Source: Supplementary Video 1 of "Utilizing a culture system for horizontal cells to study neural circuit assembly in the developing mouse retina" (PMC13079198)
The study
The authors dissociate mouse retinas, culture the cells on poly-D-lysine and laminin, with Ara-C to inhibit glial growth, and use imaging to study neurite behaviour of horizontal cells, a class of interneurons of the outer retina, under different culture conditions.

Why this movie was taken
It is a live recording of an unsorted mixed retinal culture from postnatal day 8 Tg(Cx57icre; Ai14) mice. Horizontal cells express TdTomato (red); the brightfield image (grey) also shows the TdTomato-negative retinal cells around them. Single panel, 20x objective, EVOS microscope. The yellow arrow marks the cell of interest; an asterisk marks another cell that the caption flags for leaving focus. The caption gives 97 frames, 30 min apart, over 48 h (the methods narrative says every 15 min; 30 min fits the frame count). The file repeats frames. No clock or scale bar is visible in the first and last frames.

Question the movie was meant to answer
How do horizontal cells, in particular the arrowed one, behave over two days in culture, in shape, position and relation to neighbouring cells?

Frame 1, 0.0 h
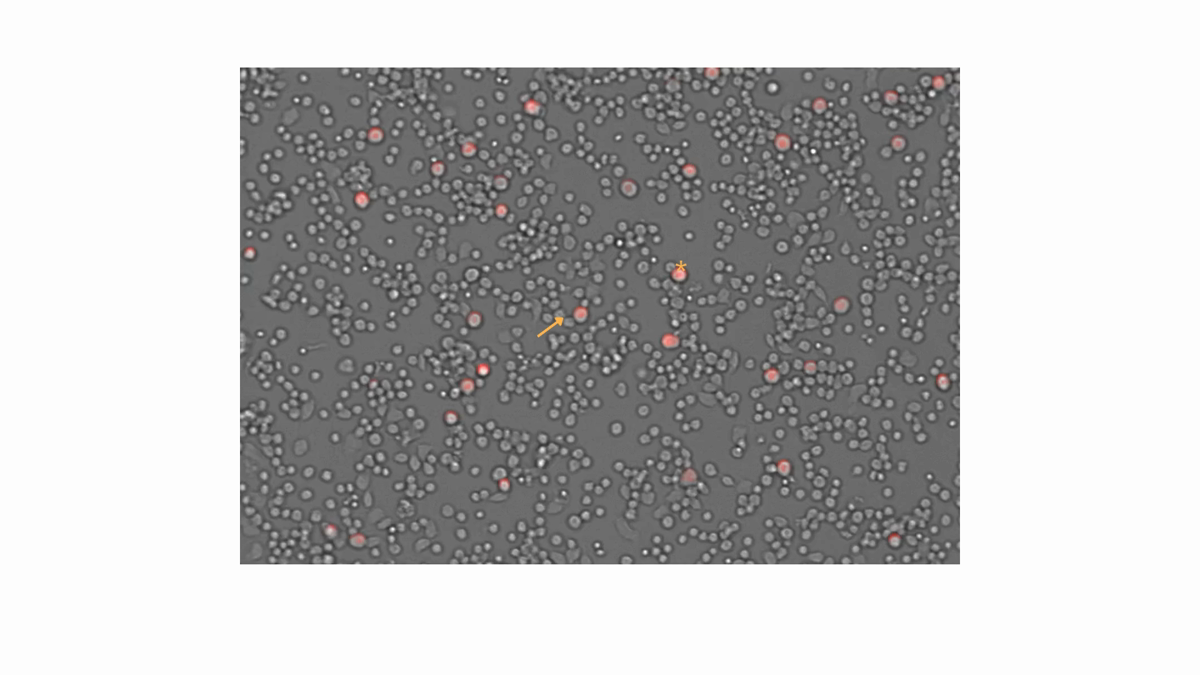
The culture holds a whole P8 mouse retina taken apart into single cells. In the intact retina, horizontal cells spread dendrites and an axon within the outer plexiform layer, contact cone and rod terminals, couple to one another through connexin-57 gap junctions, and feed inhibition back to photoreceptors. At P8 this wiring is still being assembled. Here Cx57-driven Cre switches on TdTomato, a permanent lineage mark that reports cell identity, not activity. Poly-D-lysine gives the cells a charged surface to stick to, and laminin offers integrins a substrate that supports neurite growth. The experiment asks what horizontal cells can rebuild once tissue layering is gone but other retinal cells remain.

At this point the cells look recently dissociated. The TdTomato-positive cells are sparse among many unlabelled neighbours, most of them small and round and probably largely rods, the commonest mouse retinal cell. The arrowed horizontal cell is a rounded soma, larger than most neighbours, with no resolvable neurite; the asterisked cell is similarly compact. Dissociation probably sheared off their processes, so later arbors would be regrowth. A few cells, including one faint, angular TdTomato-positive cell, already look flattened, suggesting that adhesion and spreading have begun unevenly. Small unlabelled cells lie close to the arrowed cell, but proximity alone does not show contact.

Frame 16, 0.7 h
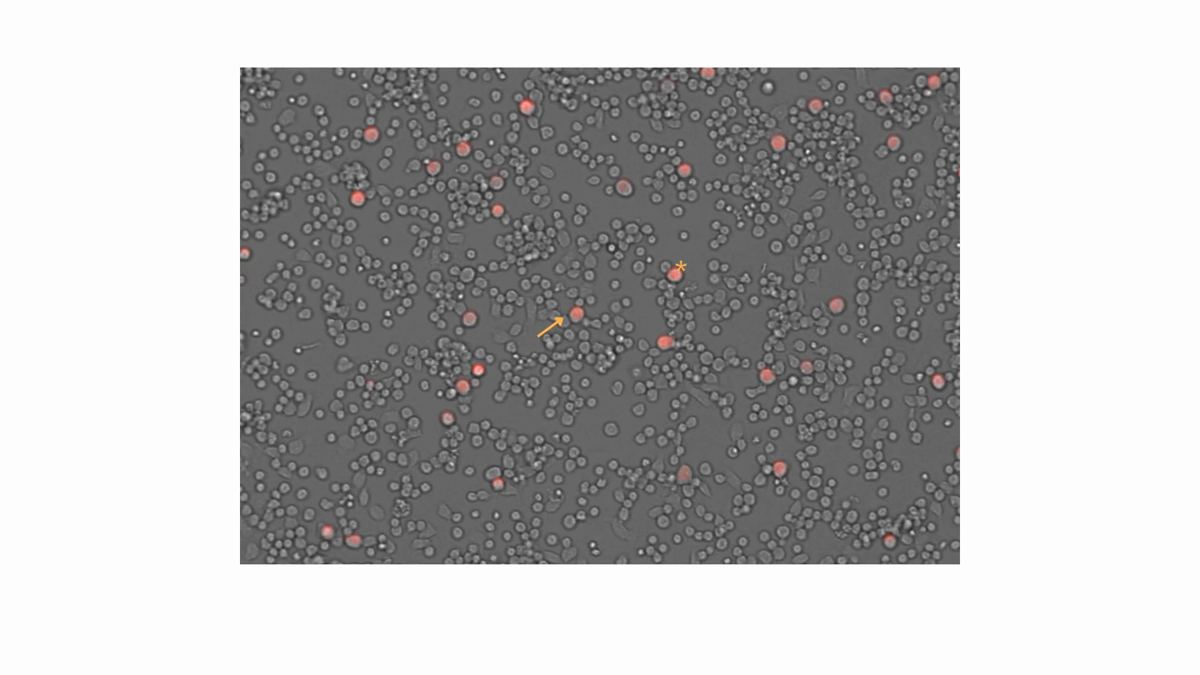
The horizontal cells are still in the settling phase: adhesion seems to be holding them, but they have not visibly begun to regrow processes. The arrowed and asterisked cells stay rounded without resolvable neurites, and both largely keep the same neighbours. Almost every cell moved by the same small amount, so this is a shift of the field rather than migration.

Some unlabelled cells now look broader, flatter or more angular, which fits continued spreading as integrins engage laminin and actin pushes the cell edge outward. A slight focus change could account for part of this, as well as for the more even TdTomato signal across the somata, so neither shows a change in expression. The horizontal cells' lag probably reflects the time needed to repair membrane and rebuild the cytoskeleton after dissociation, but 40 minutes is too short to call it a cell-type difference.

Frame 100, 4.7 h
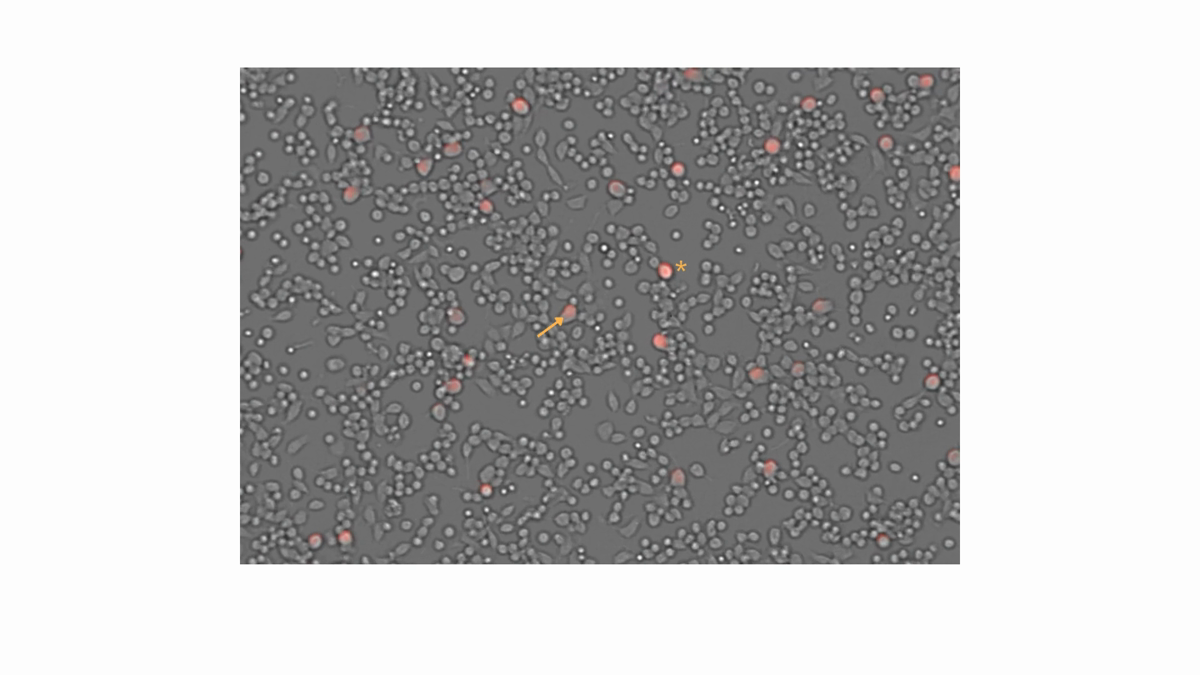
The horizontal cells are starting to spread, each on its own schedule. The arrowed cell, round at first, is now slightly elongated, and a TdTomato-positive cell further from it turns from round to oblong by about 3.4 h and stays so. The asterisked cell remains compact and bright. Nearly every labelled cell, the arrowed one included, shows about a quarter less TdTomato at 4.7 h than at 3.6 h, while the brightfield image brightens. A loss shared by round and oblong cells reflects display or focus, so it is no evidence of flattening or of reporter loss. The oblong shapes probably mean that actin protrusion and integrin adhesion have become stronger on some sides than others, a possible prelude to neurite growth, but no neurite is resolvable yet.

Many unlabelled cells have become spindle-shaped or angular, supporting the earlier reading of spreading, while most small round cells have not. The arrowed and asterisked cells shift with the field, so neither is clearly migrating. One bright horizontal cell changes position relative to its labelled neighbour, then looks smaller from about 3.4 h; weak attachment or damage is possible, but death is not shown.

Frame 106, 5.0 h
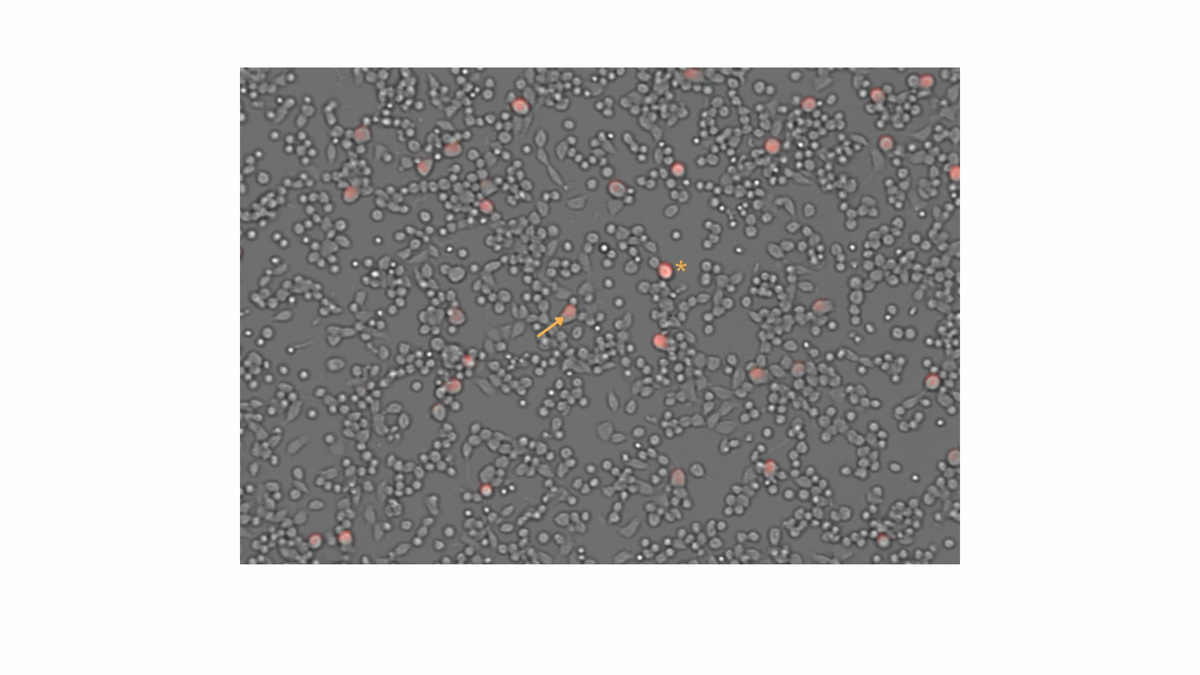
The horizontal cells hold their shapes over a single recording step, so what this interval adds is a clearer view of how unevenly they have spread. The arrowed cell keeps its place beside the same small neighbours, but its outline now reads as a teardrop: TdTomato is concentrated in the rounded end, while the base is paler and flatter. That fits a soma spreading on one side first, where integrin adhesion is probably stronger. No neurite is resolvable. The asterisked cell stays compact and bright.

Unlabelled cells look more angular, and thin edges appear that were hard to see before. The brightfield image became brighter and sharper at the same step, so these edges may already have been there, and rapid spreading is not shown. The further small drop in TdTomato is again shared by most labelled cells and is not a loss of reporter.

Actin-driven protrusions can extend and retract within minutes, and nothing here samples them. Whether the arrowed cell's asymmetry will become a neurite is still open.

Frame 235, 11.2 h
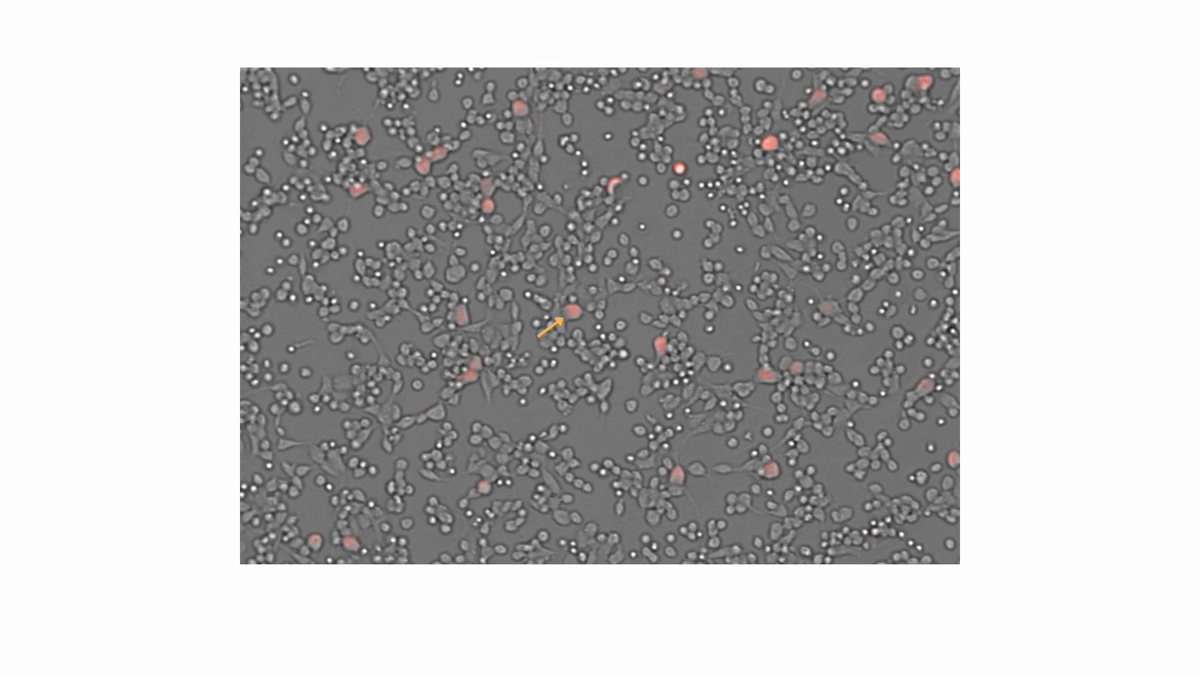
The horizontal cells are separating into those that hold the substrate and those that do not. The asterisked cell stays compact and bright to 8.3 h, then is gone by 8.6 h. The caption says it leaves focus, so it probably detached and floated up; its failure to spread fits weak adhesion, and this loss does not show death. A second labelled cell, at the lower right margin, is lost differently: it fades in place by about 8 h and leaves a shrunken, almost unlabelled body, which fits leakage through a failing membrane. The arrowed cell stays anchored to within half a soma width. It turns broad and blunt by 11.2 h, so its earlier elongation has not become a process.

Other TdTomato-positive cells shift: pairs left of the arrowed cell draw closer, and one cell above it becomes crescent-shaped from about 9 h, perhaps deformed by a neighbour or damaged. Traction, pulling by neighbours or migration could explain the approaches; contact does not show coupling.

Unlabelled cells lengthen and gather into strands and clumps, opening bare substrate. Some long, broad cells are probably Müller glia, since Ara-C blocks division, not spreading. Small refractile bodies increase, probably from dying cells.

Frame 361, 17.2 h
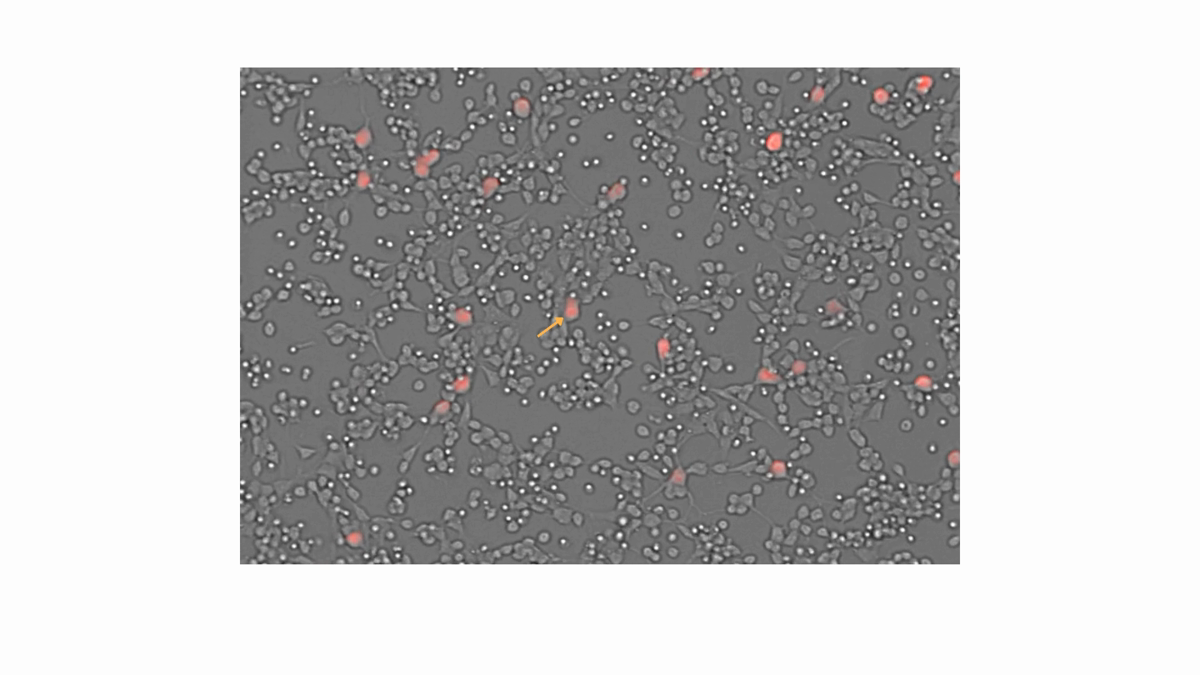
The horizontal cells are being thinned out, while the arrowed survivor polarises. Its soma, broad until about 15 h, narrows by 16-17 h into a blunt lobe pointing at the unlabelled cells above it, while its base stays put; its length reaches about 1.6 times its width. Local actin protrusion or a pull from an attached neighbour could do this; no neurite is resolvable yet.

Six other TdTomato-positive cells vanish at different times between 11.5 and 16.5 h. At least two first become compact or unusually bright, and one in a pair up and left of the arrowed cell gains a refractile spot up to an hour before it is gone. That sequence suggests shrinkage, death and detachment, though no death marker confirms it. Two of the pairings lose a member this way, whereas the pair furthest up and left stays packed together, so proximity to another horizontal cell neither protects nor dooms a cell. The crescent-shaped cell fills out again by 17 h, so deformation by a neighbour now seems likelier than fatal damage.

Refractile bodies multiply among the unlabelled cells, probably from dying neurons without their normal trophic support, while surviving spindle-shaped cells extend longer, thinner processes.

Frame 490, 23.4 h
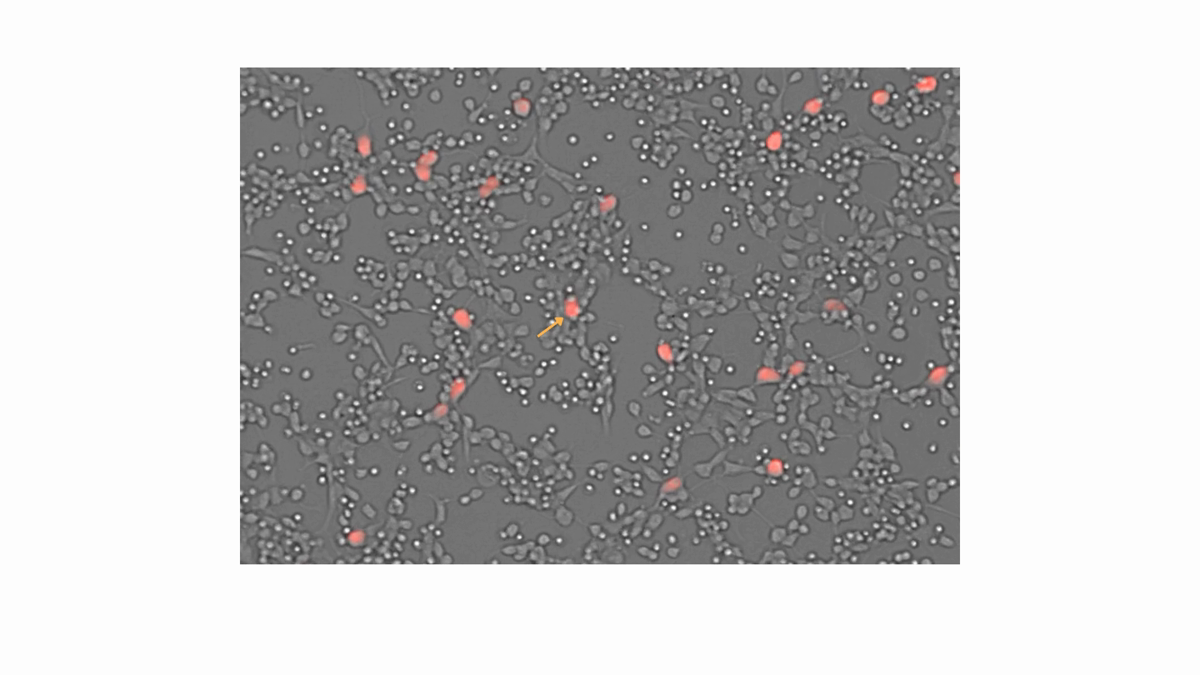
The surviving horizontal cells are holding on and remodelling, with little further loss. Every labelled cell well inside the field persists. Only two at the margins disappear, by about 18-20 h, and they may simply have left view. This fits early removal of poorly attached or damaged cells.

The arrowed cell keeps its base anchored, but its polarity is not fixed. The narrow end still points toward the cells above at 19 h, draws in from about 19.4 h so that the soma is nearly round by 21.5-22.3 h, and narrows again on the same side by 23 h. Repeated extension and withdrawal at one site fits a dynamic adhesion or protrusion there, though small refractile bodies resting against the tip partly hide it; no neurite is resolvable. Others are more mobile: the labelled cell near the right edge shifts outward and lengthens from about 19 h, and a pair to its left draws closer as the dimmer partner becomes oblong. Crawling or tension from attached neighbours could do either.

Unlabelled cells tighten into strands around clearer gaps, and one up and left of the arrowed cell extends long, branching processes. Several horizontal cells brighten together, perhaps from accumulating stable TdTomato, though focus or display could contribute.

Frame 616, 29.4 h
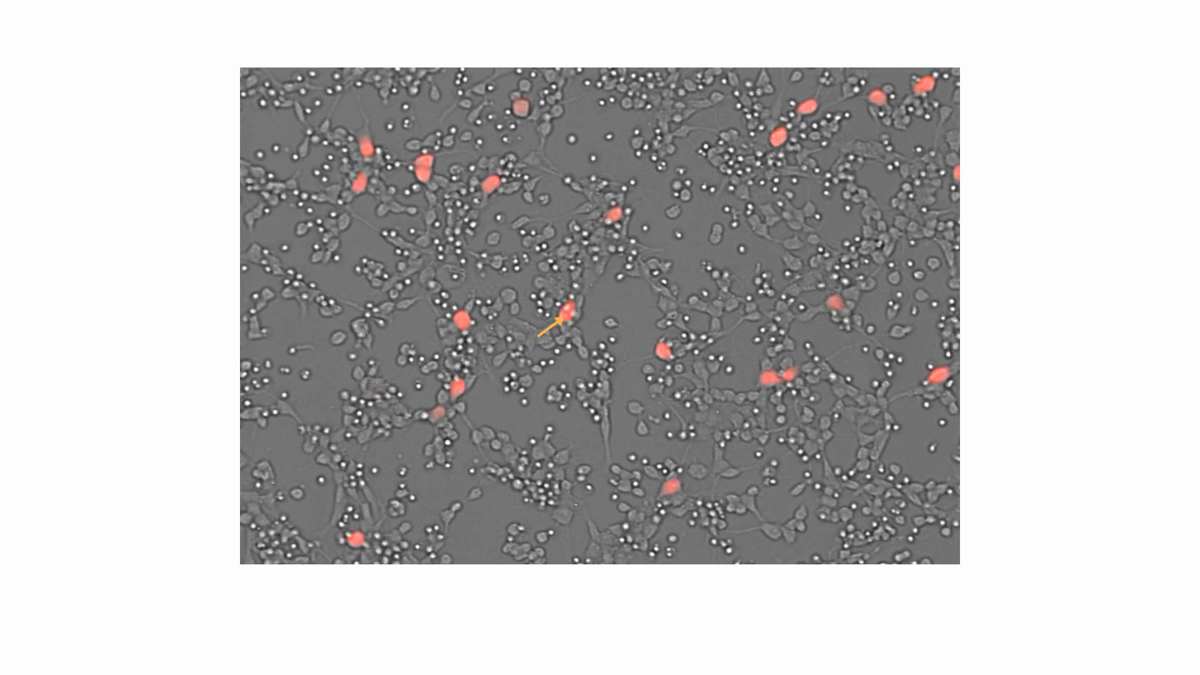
The horizontal cells are moving closer in several pairs without visibly rebuilding arbors. The pair right of the arrowed cell nearly closes its gap, another up and left of it packs into one bright mass by 28-29 h, and the two somata near the upper right edge also approach. Because partners move relative to each other, field drift cannot explain this; crawling, or tension through thin processes or intervening cells, could. Abutting somata do not show connexin coupling.

The arrowed cell stays anchored and lengthens from about 24 h, its narrow end now leaning up and to the right, to about 1.5 times its width. It still has no resolvable neurite. Refractile spots overlie its body from about 24 h, having earlier rested at its tip, so they are probably debris settling on it; an early sign of damage is the alternative.

One compact, bright horizontal cell at lower right is present at 25.8 h and gone by 26.2 h, so loss is not confined to the early, poorly attached cells, as I suggested. Unlabelled cells thin out and refractile bodies persist, while surviving cells send long, fine processes across the gaps.

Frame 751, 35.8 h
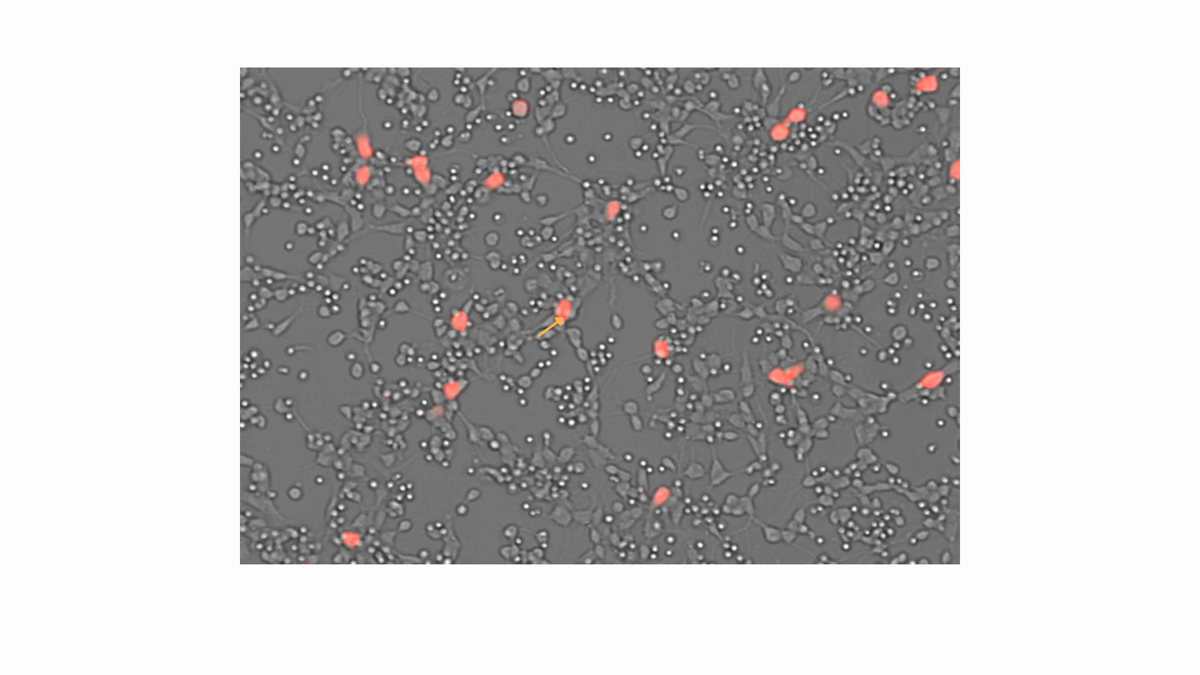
The surviving horizontal cells have stopped dropping out and keep drawing together, with no loss visible over these six hours. In the pair right of the arrowed cell, the two bodies meet at their bases, lean toward each other from about 33 h and form one V-shaped mass by 35.8 h. The two somata near the upper right close more steadily until they abut. Crawling or a pull between them could do this. In the intact retina, horizontal cells use MEGF10 and MEGF11 to space themselves into a mosaic [PMC4204463]; here any such repulsion is not keeping these somata apart. Fusion or coupling is not shown.

The cell near the right edge draws out a short TdTomato-positive taper along the unlabelled strand beside it at 33-34 h, the first candidate neurite here, though part of it is hidden again by 35.8 h. The arrowed cell stays anchored but rounds up, its length falling from about 1.4 to 1.15 times its width by 34 h before it begins to lengthen again; it has no resolvable neurite. Refractile spots on it come and go, favouring debris over damage. A horizontal cell below it moves further away and becomes brighter, so movement is not always toward another labelled cell. Unlabelled cells keep broadening and linking into strands.

